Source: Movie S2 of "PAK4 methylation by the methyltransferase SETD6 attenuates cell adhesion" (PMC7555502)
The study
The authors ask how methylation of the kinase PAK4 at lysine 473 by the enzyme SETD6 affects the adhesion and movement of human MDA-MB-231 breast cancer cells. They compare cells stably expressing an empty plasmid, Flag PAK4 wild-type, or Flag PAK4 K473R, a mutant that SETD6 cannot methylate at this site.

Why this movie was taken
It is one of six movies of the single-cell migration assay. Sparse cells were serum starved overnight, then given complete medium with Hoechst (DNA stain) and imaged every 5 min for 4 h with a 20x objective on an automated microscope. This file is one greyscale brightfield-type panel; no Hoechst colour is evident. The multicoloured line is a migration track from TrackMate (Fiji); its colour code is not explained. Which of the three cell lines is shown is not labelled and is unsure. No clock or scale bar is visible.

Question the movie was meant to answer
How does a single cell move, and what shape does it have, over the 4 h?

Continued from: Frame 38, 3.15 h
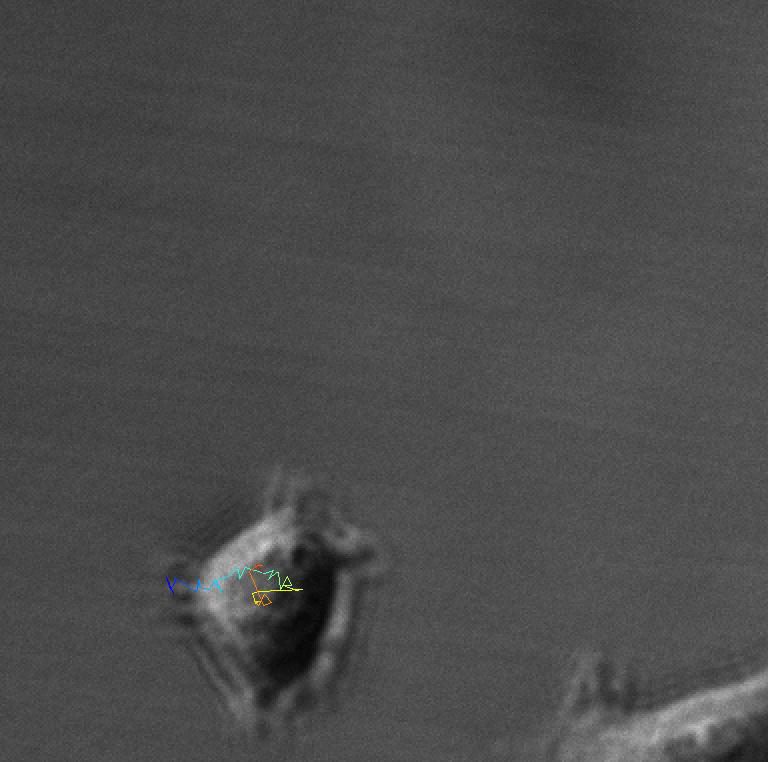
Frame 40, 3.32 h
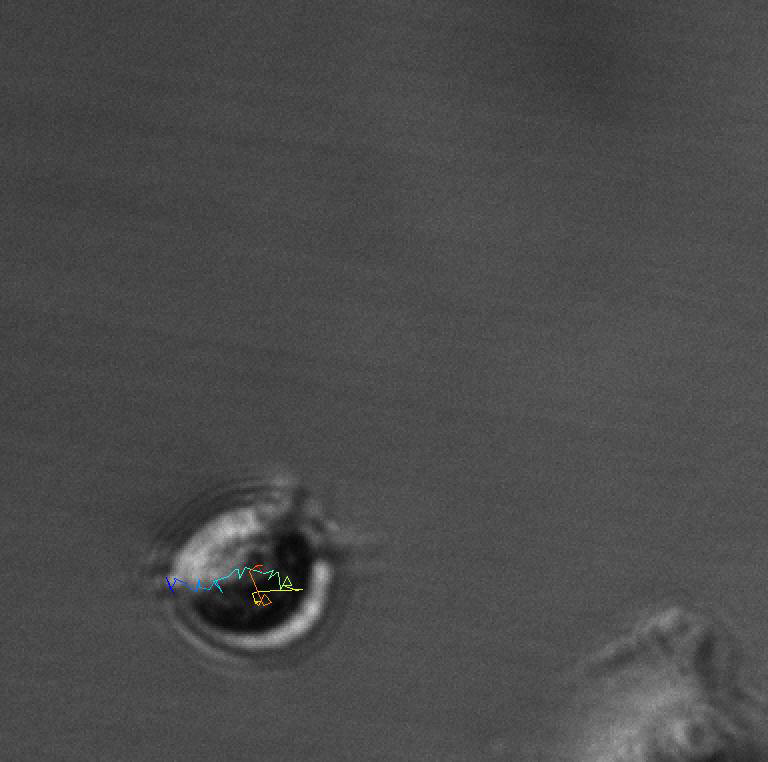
The tracked cell abruptly loses most of its grip and rounds up, its most complete detachment so far. Until 3.23 h it stretches further: the rear corner swells into a knob, the hooked front extension and upper spike lengthen, and the bottom corner sharpens between straight, taut flanks. By 3.32 h the bottom corner has withdrawn and the lower margin is a smooth arc. The body recoils upward and toward the old rear, while frayed remnants remain at the upper and upper-front corners and faint strands, probably retraction fibres, persist at both sides. Adhesions at the bottom probably failed under myosin II tension, letting the cortex round the cell toward its surviving attachments. The track's steep late step fits this jump.

Mitotic rounding becomes plausible again, although collapse within one 5-min interval favours sudden adhesion failure; chromosomes are not visible to decide.

The neighbour's taut slope breaks into folded ruffles, then a ruffled peak, but it stays spread, arguing against culture-wide detachment.

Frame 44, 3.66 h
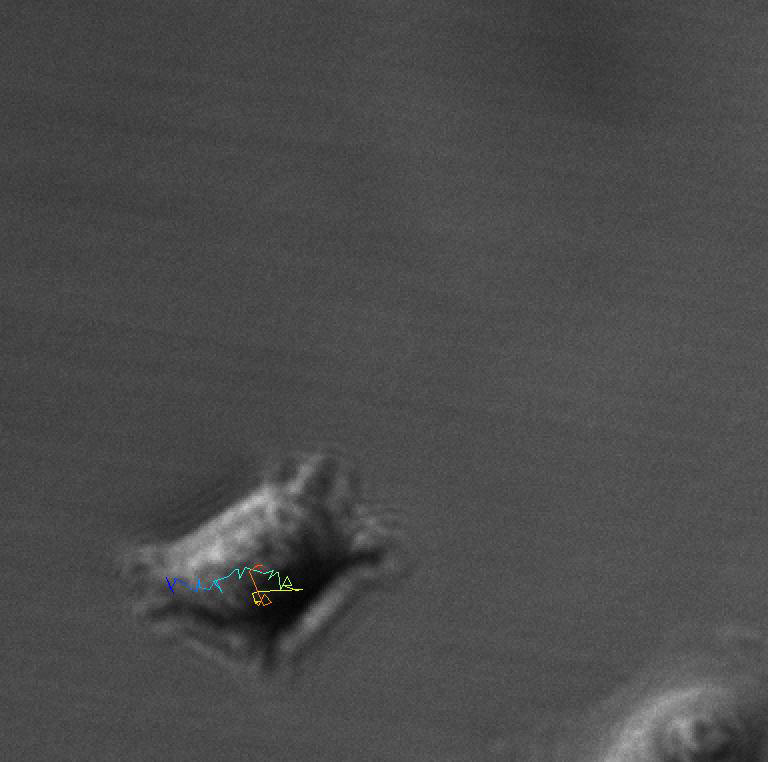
The tracked cell quickly re-spreads after its collapse, recovering its corners without travelling far. By 3.40 h, one 5-min interval later, its smooth arc is already angular: the lower front ridge is straight again, a small point re-forms at the bottom, and the upper and front corners extend where frayed remnants had persisted. Those surviving attachments probably guided renewed actin protrusion, with new adhesions letting contractile bundles straighten the edges. The old rear extends a knob by 3.49 h, and by 3.66 h it is a forked fringe, while the upper corner broadens from a spike into a ruffled fan. The body's relief softens as the outline widens, suggesting it flattens. Opposing protrusions probably balance, so no front dominates.

This rapid recovery without division makes mitotic rounding at 3.32 h unlikely; transient, partial adhesion loss fits better.

The neighbour's peak widens into a ruffled lamella through 3.49 h, then largely withdraws by 3.57 h, leaving a smooth dome: another protrusion–retraction cycle.

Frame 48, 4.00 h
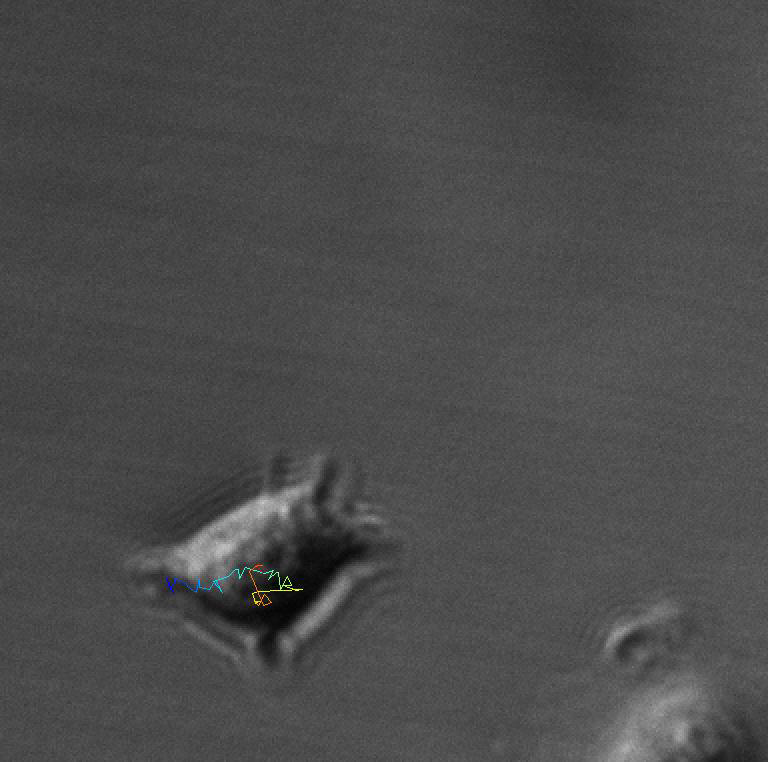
The tracked cell ends the movie anchored at several corners and contracting between them, with no lasting front. Its rear fringe rounds into a ring-like knob by 3.74 h, probably a curling ruffle, which persists at 3.83 h but collapses to a narrow tip by 3.91 h. The upper ruffled fan thins over the same period to two spikes, probably retraction fibres or filopodia, so neither protrusion matured into a stable lamella. The bottom corner instead draws out into a thick stalk by 3.91 h and holds, as the flanks beside it sharpen into taut bands. The outline shrinks slightly after 3.74 h, so myosin II tension is probably pulling the body in between surviving adhesions.

The neighbour regrows a broad ruffled lamella by 3.74 h, which reduces to a ring-like fold by 4.00 h.

Over 4 h the tracked cell protrudes repeatedly but ends only about a fifth of a body width from where it started on the substrate; most of the half-width gain in the image is dish drift. Travel seems limited more by unstable grip and polarity than by protrusive activity. One unlabelled cell cannot link this to PAK4 methylation.

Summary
After serum return, this MDA-MB-231 cell keeps remodelling its margin, probably by actin assembly, and gripping at a few corners, while myosin II tension probably straightens the edges between them. It starts tall, rounded and knobbly at 0.00 h and becomes angular by 0.43 h, yet for the first hour it hardly moves over its substrate. Much of its apparent advance then and until about 2 h is dish drift, which carries the whole field the same way by roughly 0.4 of a body width. From about 1.1 h the rear is drawn in piecemeal, giving a kite and then a wide diamond at 2.04 h, and the cell creeps slowly toward its neighbour, about 0.3 of a body width by 2.47 h. The front rounds out at 1.62 and 2.38 h without lasting. At 2.55 h the front corner collapses and the body recoils toward its old rear, probably because front adhesions failed. The cell re-forms several corners by 3.15 h, loses most of its grip at 3.32 h and is angular again by 3.40 h. It ends at 4.00 h as a broad, multi-cornered cell pulling in between its attachments. The neighbour repeatedly extends and withdraws ruffled lamellae throughout.

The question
The movie answers the question partly. The cell makes a slow, halting advance, one clear reversal and sudden recoils, not sustained crawling. Its drawn track reaches about 0.75 of a body width and ends half a width away, but the track includes the drift; relative to the substrate, the body reaches about 0.3 of a width and ends about 0.2 away. Its shape passes from round (0.00 h) to kite (1.87 h), diamond (2.04 h), lemon (2.81 h), many-pointed (3.15 h) and elongated with several corners (4.00 h); recoils at 2.55 and 3.32 h briefly smooth it. Of the five companion recordings, four cells travel about a cell length or more and one barely moves, like this cell. Absolute speed is not available without a scale bar. One cell of unlabelled genotype says nothing about K473 methylation.

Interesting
1. Attachments may guide re-spreading. Spikes persist near the same upper site at 2.04, 3.15 and 4.00 h, while the substrate is still, and corners return within 5 min of the 3.32 h collapse, suggesting that surviving adhesions or retraction fibres direct new protrusion. Confidence is moderate. Image paxillin and LifeAct by TIRF, or cut the fibres with a laser.

2. Weak grip may limit travel more than weak protrusion does. Extensions are frequent but rarely last, collapses are abrupt, and net travel is close to nil. Confidence is moderate for this cell and low in general. Vary fibronectin density, inhibit myosin II mildly, measure traction forces, and compare many drift-corrected cells of each PAK4 line.

3. The neighbour's ring-like folds (1.87 and 4.00 h) could be curling ruffles that enclose fluid; in other cells, circular ruffles can precede macropinocytosis (PMC5481797). Confidence is low, because uptake is not visible and a fold alone could give this shape. Test with fluorescent dextran, with and without EIPA, alongside an actin reporter.

